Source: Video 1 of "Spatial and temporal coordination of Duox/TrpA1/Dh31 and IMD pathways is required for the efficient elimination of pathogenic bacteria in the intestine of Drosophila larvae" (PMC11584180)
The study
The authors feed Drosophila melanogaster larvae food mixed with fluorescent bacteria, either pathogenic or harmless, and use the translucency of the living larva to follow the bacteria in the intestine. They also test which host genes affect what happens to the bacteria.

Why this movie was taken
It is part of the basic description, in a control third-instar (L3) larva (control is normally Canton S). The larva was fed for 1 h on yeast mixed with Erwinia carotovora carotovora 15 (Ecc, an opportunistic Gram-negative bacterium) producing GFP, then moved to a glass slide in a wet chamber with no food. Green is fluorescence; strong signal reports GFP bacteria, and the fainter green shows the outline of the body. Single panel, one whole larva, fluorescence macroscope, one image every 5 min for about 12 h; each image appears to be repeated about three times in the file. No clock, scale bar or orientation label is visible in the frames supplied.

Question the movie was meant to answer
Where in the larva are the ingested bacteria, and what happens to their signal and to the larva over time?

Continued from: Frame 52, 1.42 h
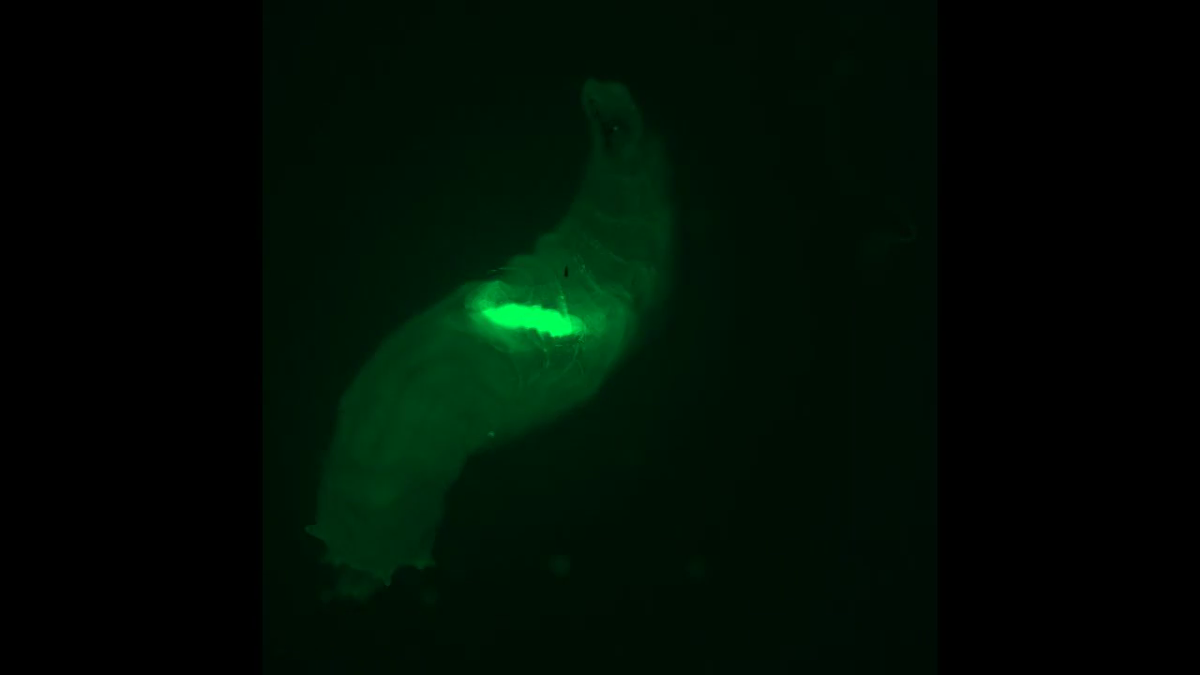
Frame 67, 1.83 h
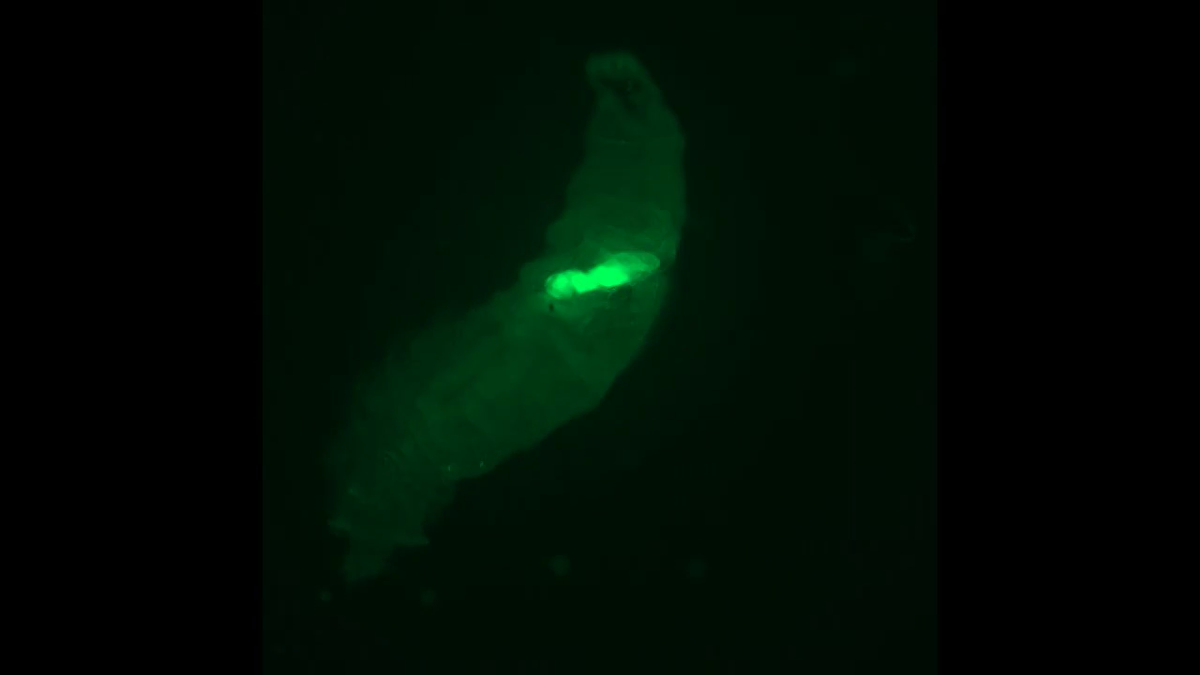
The larva's Ecc signal starts to fade while the bacteria stay in the same anterior loop. From 1.42 to about 1.67 h the larva keeps a contracted posture, apart from a brief head withdrawal near 1.58 h, yet the mass narrows, one end tapers and its bright signal falls by about 15%. The fall is not just a matter of posture: at the next full extension, 1.83 h, the signal is about 40% lower than at the matching extension of 1.33 h, and the glow that scatters around the body weakens with it. This is the first sign of loss. Killing with GFP breakdown could cause it, as could quenching, or slow release of a little of the load; a loop sinking deeper would contribute. Because the core was saturated, the true loss is probably larger.

By 1.75 h the loop begins to ride forward, and by 1.83 h the head has extended and the dark speck lies behind the mass, as the towing idea predicts. A dimmer, smooth-edged lobe reappears at one end, as at 1.33 h, so it is probably a caecum or gut fold coming into view. No bright plug shows farther back, so the bacteria remain held anteriorly even as they dim.

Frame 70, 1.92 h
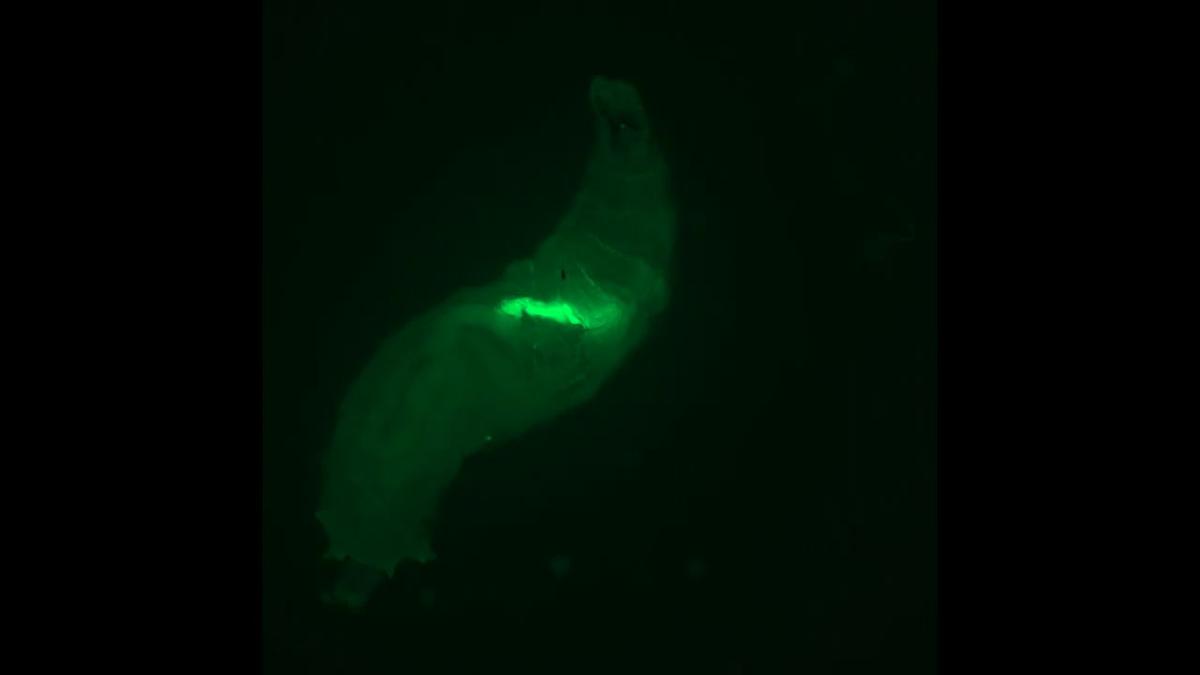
The larva contracts its front half again, and its Ecc-filled gut loop slides back, but the load is now clearly weaker. The rear fills out, and the dark speck returns to a position ahead of the mass, as the towing idea predicts. Compared with the same contracted posture at 1.42 h, the bright signal has dropped by about 40%, and the fully bright core has shrunk to a fraction of its former area. Folded cuticle, tracheae or a loop turned edge-on may sharpen the jagged outline of the thinner band, but they do not explain the parallel fall in the diffuse glow around the larva. So the band is losing signal, by killing with GFP breakdown, quenching or partial release.

A faint arch of the next gut loop now shows, joining the end of the mass, and dim curved bands of posterior gut are visible in the broadened rear. Weaker glare helps reveal them, though a little diluted GFP may be entering the arch. None holds a bright plug. The stalk beyond the tail is part of the body, probably the retractable posterior spiracles, which it has pushed out and drawn in since the start, so nothing seen there counts as expelled bacteria.

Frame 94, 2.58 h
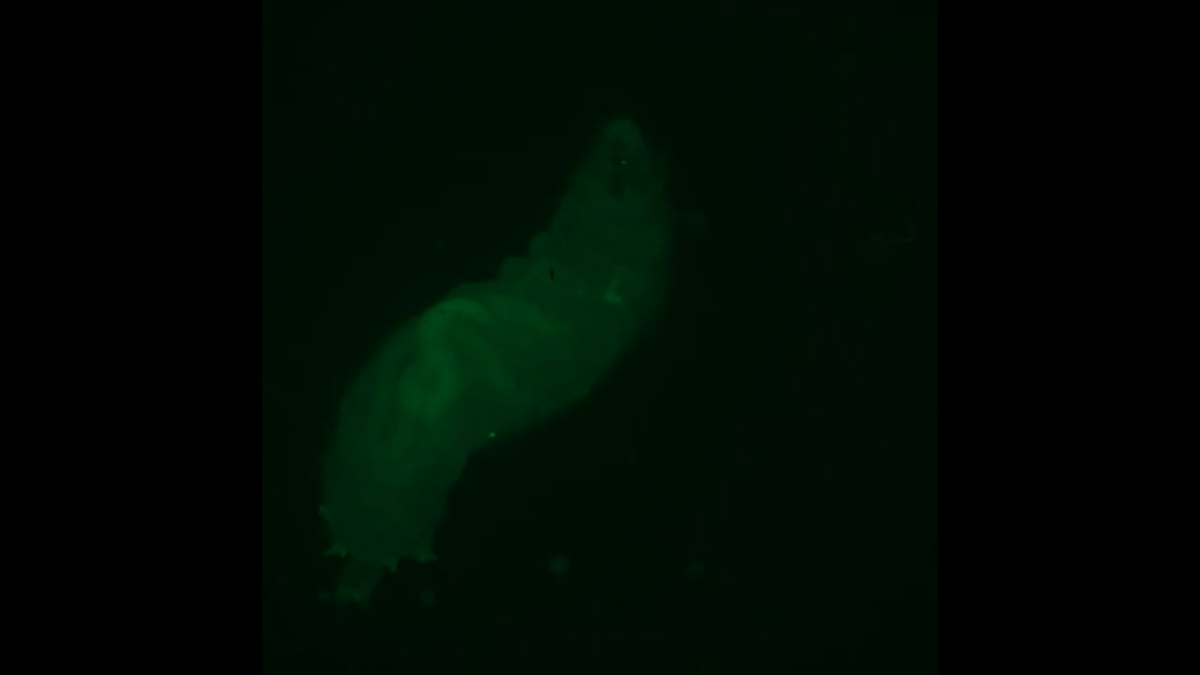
The larva's fading Ecc signal now collapses. It stands at about half its plateau until 2.08 h, then falls to about a third by 2.17 h, under a tenth by 2.33 h and about 1% by 2.50 h. The trunk and cuticular speck move little, so posture cannot explain this.

The loss works from both ends. At 2.17 h the part of the mass toward the flank dims while a faint lit tube runs from the other end into the arch of the next loop. By 2.25 h that end has emptied as well, leaving fragments between. This pattern suggests that some contents are moving on as the signal dies, as if a block had opened; from other work, a valve-like narrowing lies where the anterior midgut meets the acidic region (PMC2933646).

Yet the arch and coil stay dim, brightening only slightly, far too little to account for the lost signal, and no bright plug crosses the rear. Bulk passage of still-fluorescent bacteria is therefore unlikely. Killing with GFP breakdown fits best; released contents could also be diluted, or quenched in the acidic segment, and fluorescence alone cannot decide. The head's further retraction by 2.58 h shows the larva is still moving.

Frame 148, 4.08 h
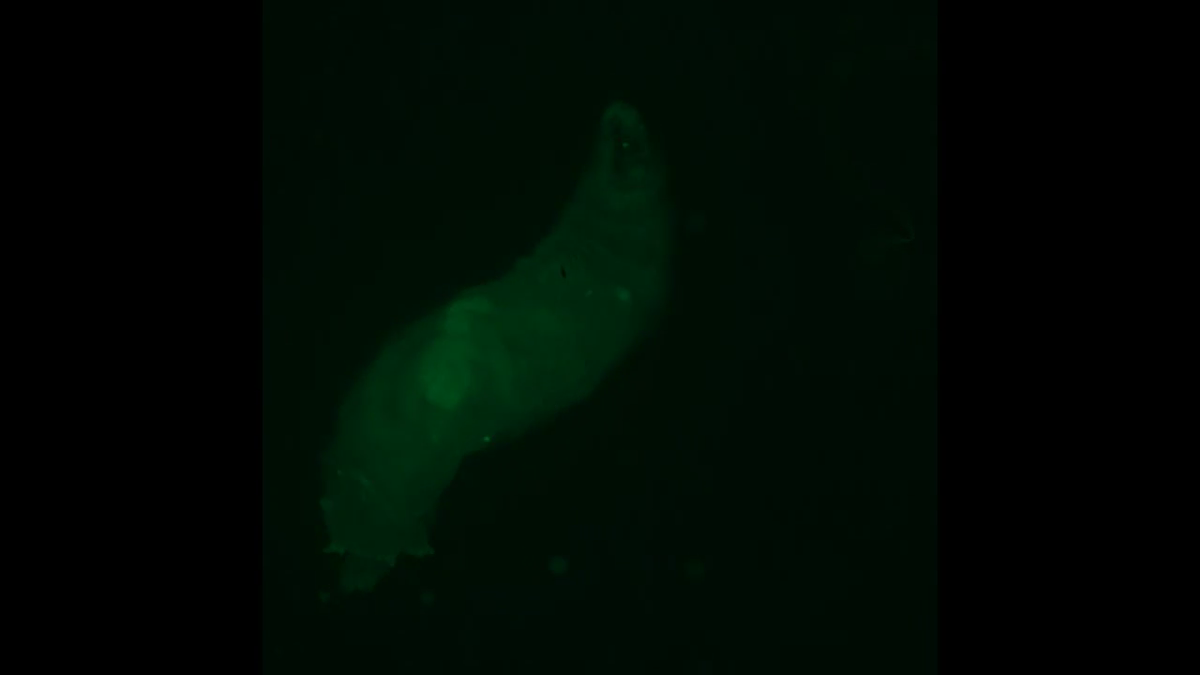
The larva has cleared its bright Ecc signal without a visible rebound, while its body and gut keep working. For 90 min no bright mass re-forms in the anterior segment, so any surviving bacteria have not grown back to a detectable level. A small straight-edged patch close to the flank comes and goes, clear at 3.83 h and only a spot by 4.08 h. It also shows near the body wall when the larva stretches at 3.25 h. It could be a pocket of residue or folded tissue turning in and out of view, but it is not steady regrowth.

Farther back, the gut coil brightens slightly until about 3.1 h, first as an open ring, then from 3.42 h as a fuller, rounded loop, and then stays level. A little diluted GFP or fluorescent food has probably moved on into it, with visceral muscle refolding the tube. It remains far dimmer than the original mass.

No bright deposit appears beyond the tail, which weakens bulk expulsion. Acid quenching is less attractive as a lasting explanation: known pH maps put a neutral anterior midgut before the acidic zone and neutral to alkaline gut after it (PMC4890030), so live bacteria passing through should glow again. The loss fits killing with GFP breakdown.

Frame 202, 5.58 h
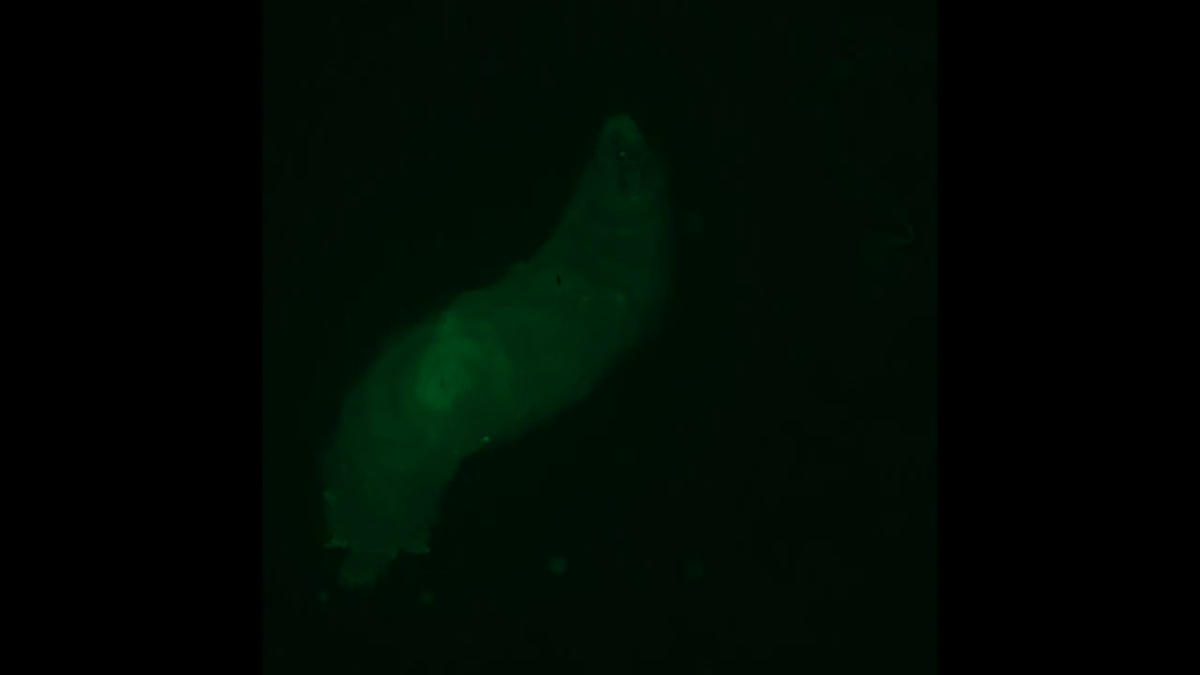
The larva keeps its gut free of any bright Ecc signal, now for about three hours, while it makes repeated stretches. If many live, GFP-producing bacteria had survived, a rebound in the unfed gut would be plausible, yet the old anterior site shows only a weak patch that shifts and fades. This further favours killing with GFP breakdown, although bacteria too few to detect cannot be excluded.

The larva stretches at about 4.92 and 5.08 h and most strongly at 5.42 h: the head reaches forward, the rear slims and the whole coil is carried toward the head. It falls back within one or two images each time. These are brief bouts of body-wall contraction in an otherwise quiet animal, and they show that it is alive.

The gut coil, smooth and rounded until 4.58 h, turns uneven during the stretches and curls around a darker centre by 5.58 h, when the trunk has nearly regained its 4.08 h position. The stretches themselves may have left the tube refolded, with visceral muscle helping. The coil's glow keeps its level and does not advance toward the tail, and no new deposit appears outside, so expulsion remains unsupported.

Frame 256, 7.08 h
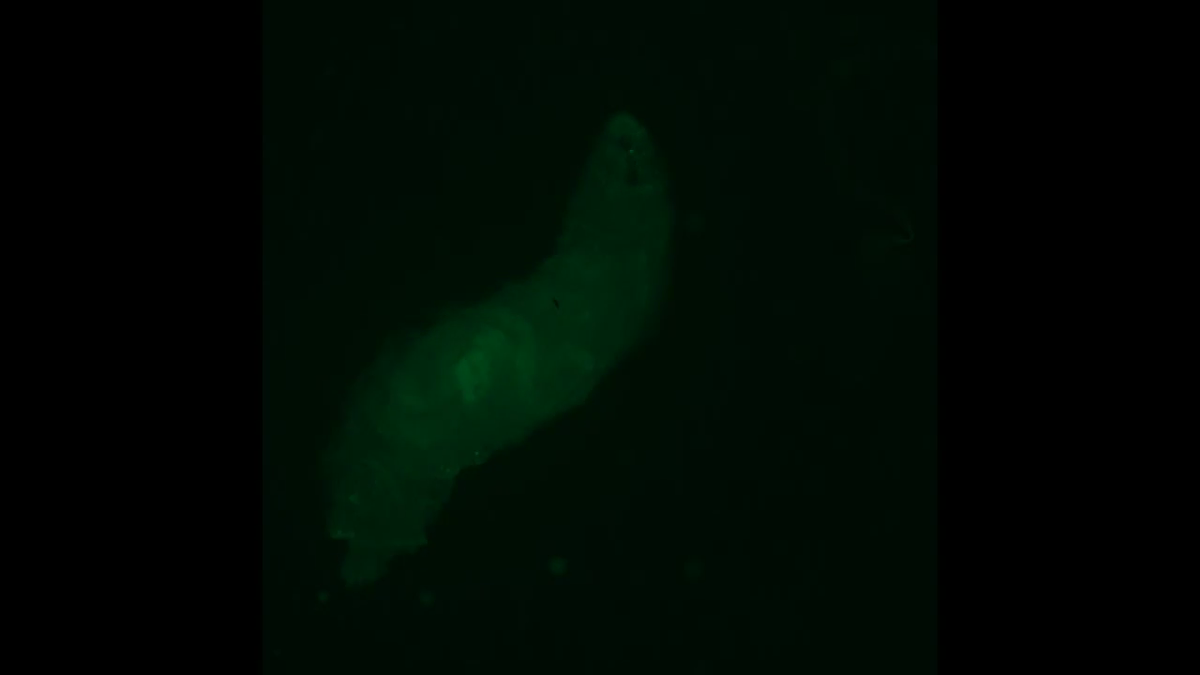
The larva goes on living with no detectable Ecc rebound, now about four and a half hours after its bright signal collapsed. Such a long absence makes regrowth of a large surviving population unlikely, and fits lasting killing with GFP breakdown, although a few survivors would still be missed.

Brief stretches continue. At 5.92 h the head reaches forward, the rear slims and the coil rides toward the head, and by 6.00 h all have returned; weaker ones follow at about 6.17 to 6.25 and 6.50 h. The stalk at the tail, probably the posterior spiracles, draws in at 6.58 h and re-extends.

The posterior gut coil keeps reshaping between these movements. Its dark centre persists to 6.08 h, fills in by 6.33 to 6.58 h and faintly reopens at 6.83 h. Stretching may turn the coil, but visceral muscle refolding the tube or shifting its dilute contents probably contributes, and slight focus changes could too.

By 7.08 h another mild stretch has slimmed the rear, and the coil is narrower and nearer the head while the cuticular speck has shifted rearward. This opposite movement again suggests gut sliding beneath the body wall, so its slight dimming reflects posture. No new deposit appears outside the tail.

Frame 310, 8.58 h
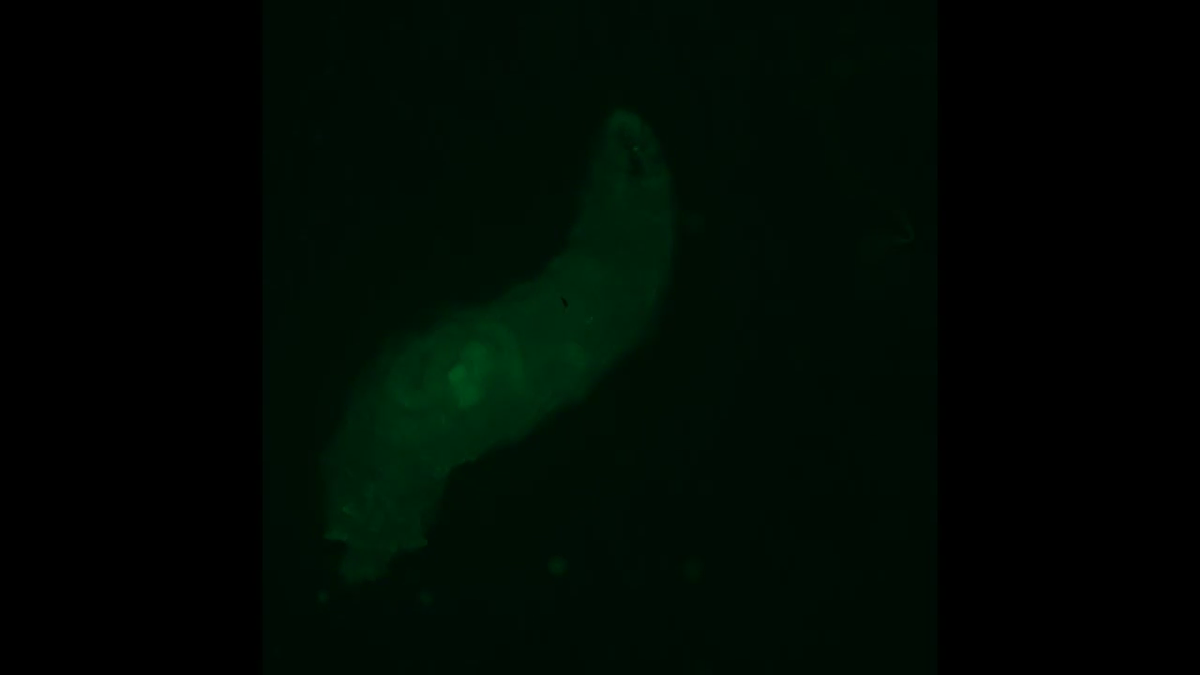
The larva remains alive with no Ecc rebound six hours after the bright signal collapsed, while brief stretches keep carrying its gut to and fro. No bright mass re-forms at the anterior site, so lasting killing with GFP breakdown still fits best, though a few survivors would escape detection.

The rear trunk slims at 7.33 h, is fullest at 7.58 h and slims again at 7.75 to 7.83 and 8.08 h, as contraction and relaxation of the body wall shift hemolymph. The strongest movement comes at 8.42 h, when the head extends and the gut coil slides forward, to return by 8.50 h.

The dim posterior coil is thick at 7.50 to 7.58 h, looks like two lobes from about 7.75 h and ends as a compact, uneven patch by 8.58 h. Much of this goes with the stretches, which turn and shift the tube, though visceral muscle may also squeeze or fold it. The patch's slight local brightening fits overlapping folds or gathered contents better than bacterial growth, because the coil's overall glow stays level and does not spread. The glow makes no sustained advance toward the tail, and no new deposit appears outside.

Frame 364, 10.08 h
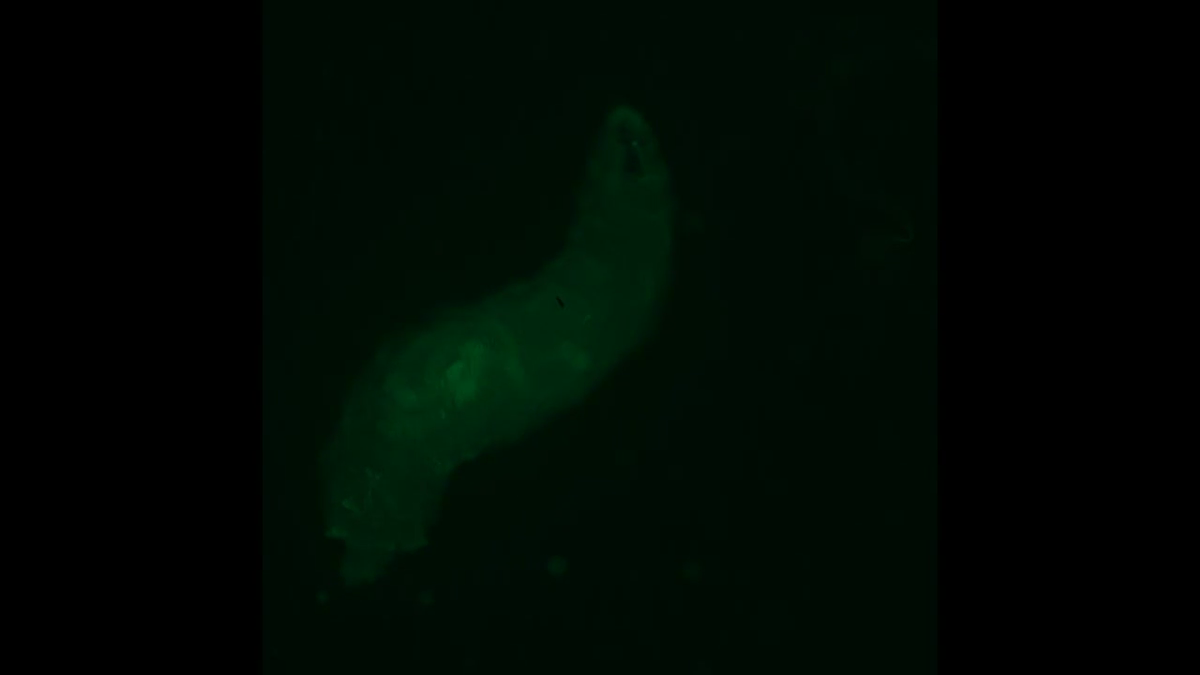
The larva still shows no Ecc rebound, seven and a half hours after its bright signal collapsed, and it has become much quieter. Its last clear body movement is at about 8.83 h, when the head extends, the trunk slims slightly and the gut patch shifts forward. It settles back by 9.08 h, and from 9.33 h its outline barely changes. It may be resting or weakening without food, so this last stretch is weaker evidence of vigour than the earlier movements.

The gut still changes slightly: the compact patch lengthens into an oval by 8.83 h, then becomes uneven and a little dimmer by 10.08 h. Visceral muscle could be gently reshaping it, though fine lines now crossing it, probably tracheae, could also break up its outline. The patch neither grows nor advances toward the tail, as expected of residual or autofluorescent contents rather than multiplying bacteria. Lasting killing remains the best reading, with acid quenching or a few survivors still possible.

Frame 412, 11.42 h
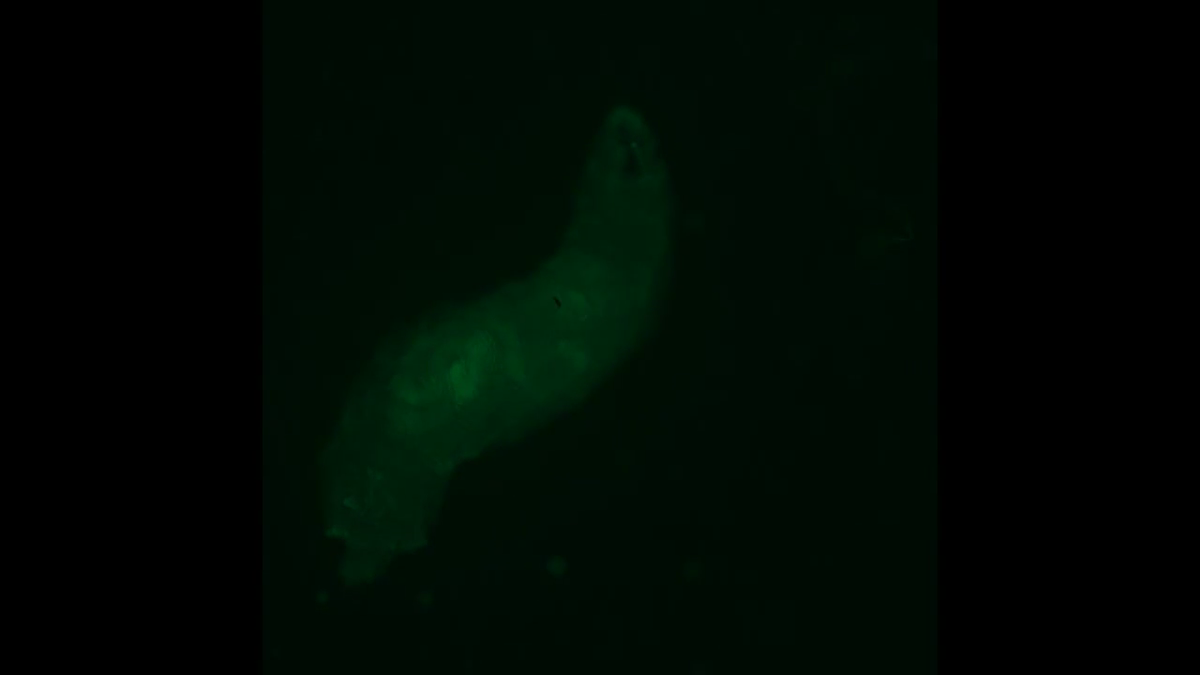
The larva shows no Ecc rebound nearly nine hours after its bright signal collapsed, and its body wall is now almost still. The head, trunk outline and tail projections hold their places throughout, with only a slight drift of the cuticular speck. With no clear body movement since about 8.83 h, the movie can no longer tell a resting larva from one that is failing after hours without food, so survival to the end is not shown by posture alone.

The gut changes only subtly. The arms curling around the posterior patch become somewhat easier to see, while the patch stays in place. By 11.42 h a faint rounded patch appears beside the speck, near the old anterior site. A gut fold sliding into view, perhaps through remaining visceral muscle activity, explains it better than bacterial regrowth, because it is no brighter than the other dim gut contents. One late appearance cannot settle this, but lasting killing still fits best, with acid quenching or a few survivors possible.

